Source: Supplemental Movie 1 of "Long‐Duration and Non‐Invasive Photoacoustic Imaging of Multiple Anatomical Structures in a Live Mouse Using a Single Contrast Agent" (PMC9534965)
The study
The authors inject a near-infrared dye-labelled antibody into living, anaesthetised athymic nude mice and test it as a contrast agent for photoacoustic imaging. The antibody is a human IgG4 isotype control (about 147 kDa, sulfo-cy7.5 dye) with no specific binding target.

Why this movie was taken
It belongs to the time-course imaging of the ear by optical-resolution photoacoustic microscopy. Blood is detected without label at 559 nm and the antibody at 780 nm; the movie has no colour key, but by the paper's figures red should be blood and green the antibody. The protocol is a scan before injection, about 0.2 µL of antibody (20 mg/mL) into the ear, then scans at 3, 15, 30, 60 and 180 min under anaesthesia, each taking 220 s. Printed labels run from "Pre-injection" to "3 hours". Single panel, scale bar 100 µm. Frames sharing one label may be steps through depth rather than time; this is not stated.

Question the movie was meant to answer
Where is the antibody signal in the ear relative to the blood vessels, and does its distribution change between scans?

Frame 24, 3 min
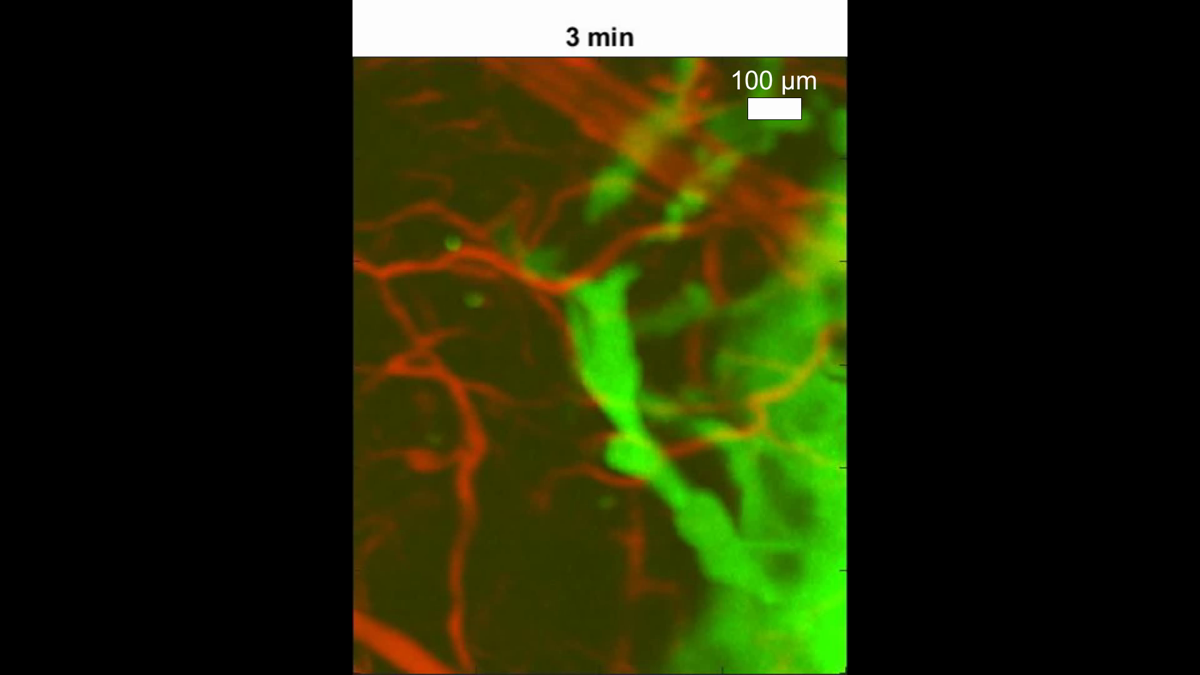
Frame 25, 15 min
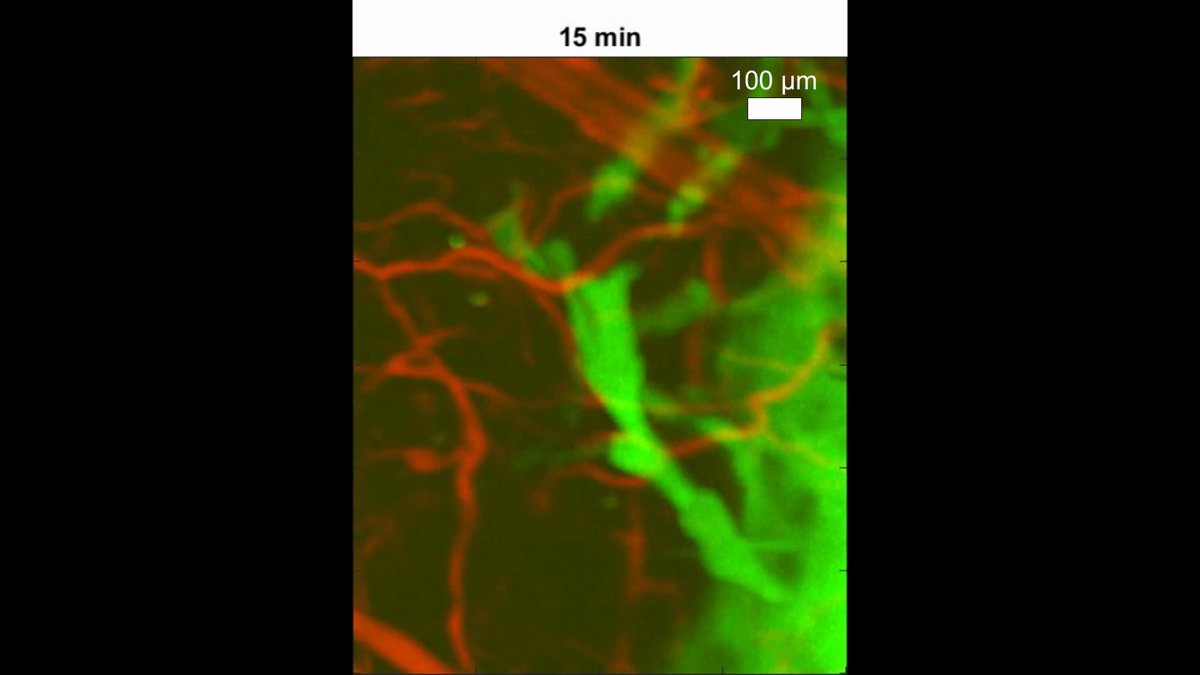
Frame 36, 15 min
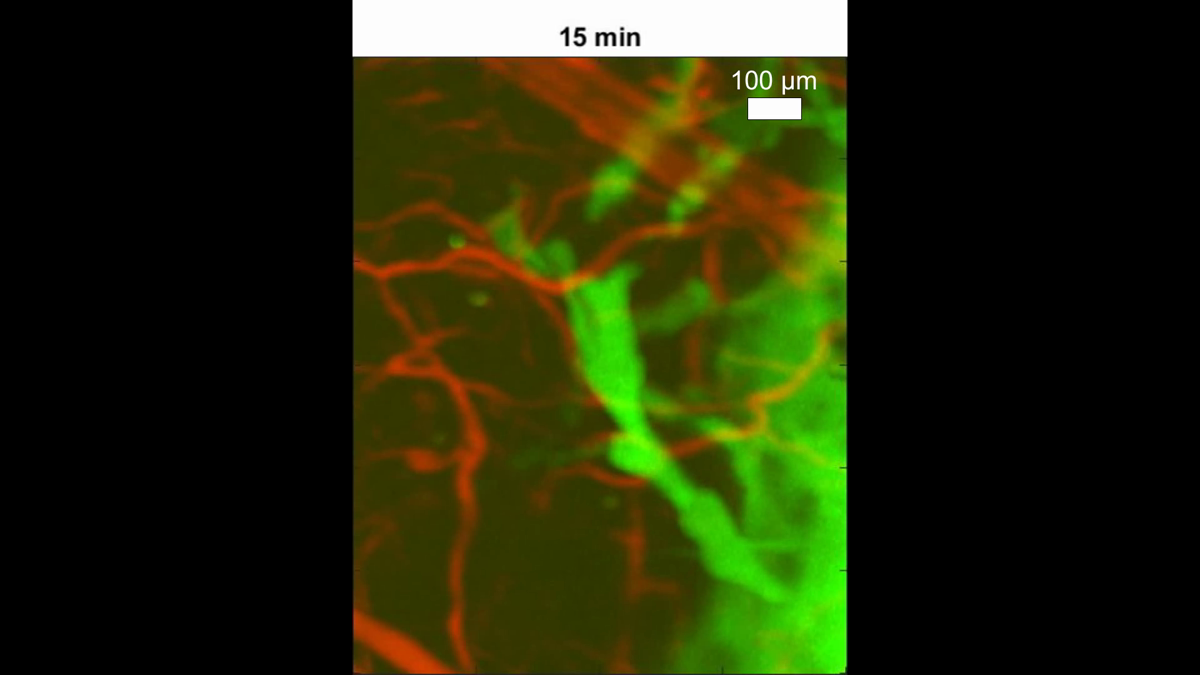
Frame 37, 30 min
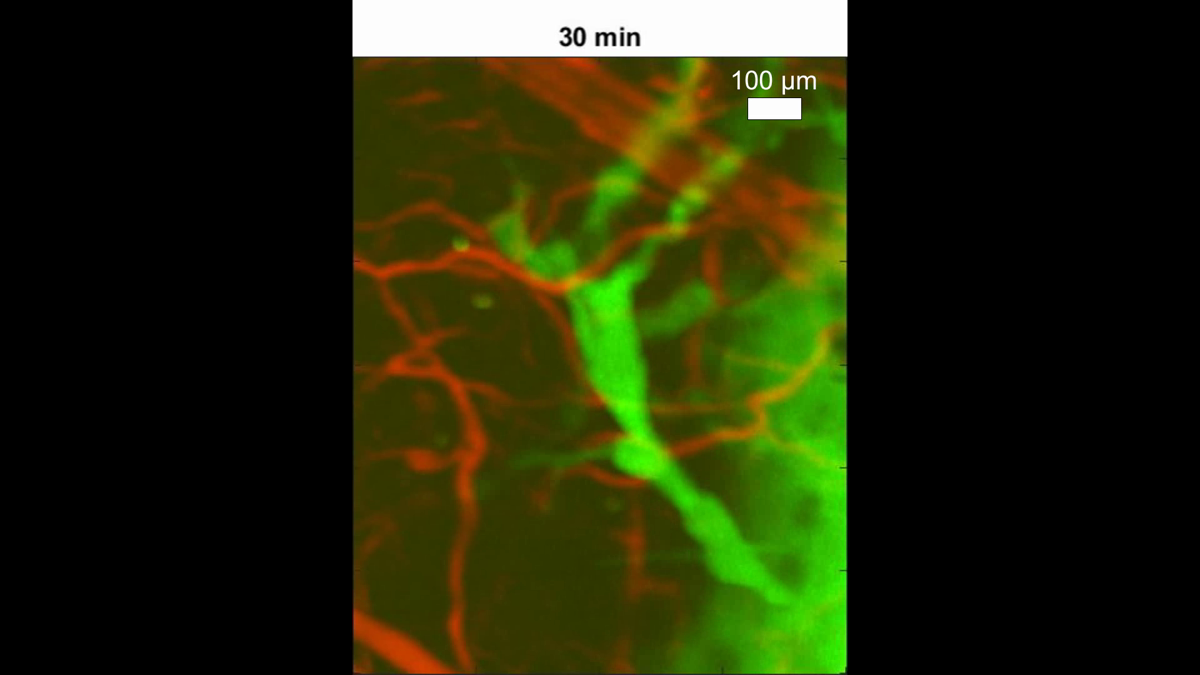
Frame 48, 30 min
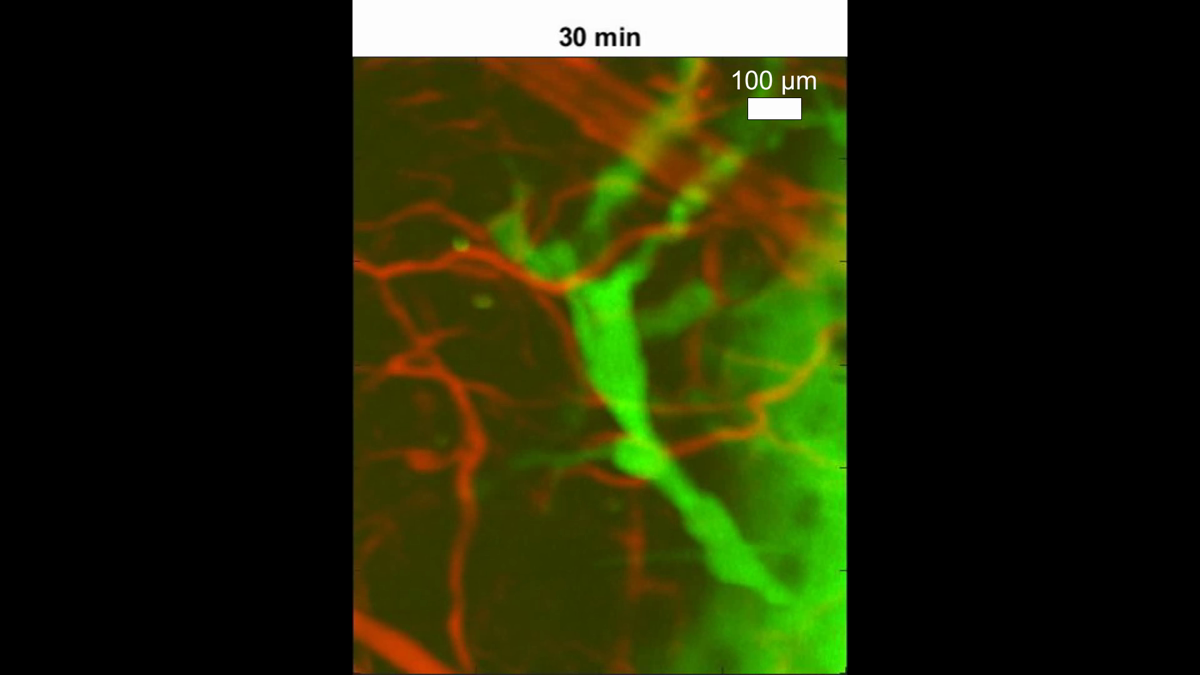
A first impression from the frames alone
A filled strand vanishes beside a still-full depot, leaving a diffuse haze. Seen: the strand has sharp borders at 3 and 15 min. At 30 min its borders are gone and the dermis there holds only a smooth, weak haze, while the adjoining main channel stays bright and sharp in the same scan. Established: diffusion should not selectively empty a lumen lying next to a strong source. Inference: three readings compete. Antibody-free lymph may have flushed a real lymphatic. The lymphatic may have collapsed as injection pressure fell. Or the strand was never a vessel but a temporary fluid tract in the matrix, which closed and let its antibody spread into surrounding dermis. The notes did not consider the last reading, which the haze makes plausible. If true, some early sharp 'channels' after intradermal injection would be pressure-opened tissue paths.

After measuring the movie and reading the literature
One antibody-filled strand empties beside a full channel
In one mouse ear injected with a dyed antibody, one thin strand by the injection site lost its dye within half an hour while the channel next to it stayed full; tissue beside it did not brighten in the next scan, the cause was not tested, and the paper's own figure shows the loss at least one scan earlier than the movie does.

The cause cannot be tested on these files: there are no depth stacks, flow data or lymphatic markers. What can be checked is the loss itself, in one strand of one ear.

After a small injection of dyed antibody, the movie shows a bright depot, a beaded main channel, and a branched strand about 50 um wide joining them. The strand is sharp at 15 min and gone at 30 min beside a channel that stays bright. The first reader also saw a haze left in its place.

The loss is real in the images. Strand contrast falls from 90 to 8.5 grey levels and does not recover by 180 min; the main channel keeps 97%. Shifts up to 10 pixels do not recover the strand, although they recover the channel and depot holes. The movie is seven still images, so the loss rests on single scans. One thin line nearby dips at 30 min and returns, which is a reason for caution.

The haze did not appear with the loss. Tissue on either side is unchanged from 15 to 30 min (63.0 to 63.5, 132.5 to 132.4), so what remains is the depot's own gradient. From 60 min the gap brightens somewhat more than background; slow late spread, from depot or strand, is not excluded. A tract that closed and returned its fluid is also possible.

The timing cannot be trusted. Fig. 2a of the same ear shows the strand at 3 min but not at 15 min, one scan before the movie. The movie's blood image appears to be one image reused after injection, and its pre-injection panel is another field. The loss falls between 3 and 15 min or between 15 and 30 min.

A focus change is unlikely: stated focal depth exceeds ear thickness, and a maximum projection would not let dim haze hide a brighter strand.

The best explanation, inferred at about 55%, is a lymphatic side branch filled by the injection that then drained or narrowed. Two beaded strands in the same movie also dim, from 30 to 60 min, and channels in Fig. 2a dim from 3 to 15 min by eye. Against it, the paper reports filling under anaesthesia, Fig. 2b looks stable from 30 to 60 min, and a model has injection pressure relaxing within about a minute.

The paper shows the loss in Fig. 2a without comment and quantifies only a vessel that stays visible. This is a single, probably ordinary case; its main use is a warning about scan labels and reused images.

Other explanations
(a) Temporary tissue tract that closed and spread antibody into adjacent dermis: about 8%. For: next to the depot, seen only early; the gap brightens slightly above background from 60 min. Against: no rise at 30 min when the strand is already gone. (b) Temporary tract that closed, its fluid returning to depot or channel: about 15%. Smooth walls and branching lean against it; nothing excludes it. (c) Focus, depth or displacement: about 8%. For: the horizontal line dips and returns; no raw depth data. Against: in a maximum projection a dimmer haze cannot hide a brighter strand; stated focal depth (about 300 um) exceeds ear thickness; shift search fails; no return by 180 min. (d) Image assembly or processing made the loss: about 8%. For: reused red image, wrong pre-injection field, movie and figure disagree. Against: Fig. 2a shows a loss in panels whose red image does vary. Whatever the cause, the timing is unreliable. (e) Bleaching or a dye-environment change: about 6%. Against: main channel keeps 97%.

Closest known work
PMC9534965 (opened, source) is nearest: Fig. 2a of the same ear shows the loss without comment; it reports emptying of lymphatics only after waking. Left as new: only the description and measurement of one strand emptying under anaesthesia beside a full channel. PMC10704085 (opened by keyword): same group, labelled IgG4 in mouse ear; antibody area grows about 40% by 3 h; warns signal is not concentration; the passages returned describe no vanishing strand. PMC10375963 (opened by keyword): model in which lymphatic drainage is strong at high injection pressure and falls within about a minute; same principle, no strand imaging. PMC6137045 (abstract, opened by keyword): pig skin expands locally on injection rather than rupturing into one cavity; bears on tracts, no lymphatic imaging seen. PMC9207296 (abstract only, not opened): labelled insulin in mouse ear, same imaging method. Four searches found no report of one strand emptying beside a full one; coverage was limited.

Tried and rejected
Depth steps within a label: each label is one still image. Displacement: shift search fails to recover the strand. Whole-frame phase correlation gave zero shift and was replaced by local matching. Conserved signal: the box sum fell 41% from 15 to 30 min (510,325 to 301,416), but the channel mask is imperfect and a maximum projection does not conserve signal, so it is not used as proof. Matching movie scans to figure panels by eye failed: 15 min differs in the strand, and the figure's 60 min looks less filled than the movie's. Red vessels as a same-scan control: rejected. Stretch-matching the pre-injection panel to Movie 2 gave only 0.57 without proper alignment, so that identity rests on appearance. A check failed with an error.

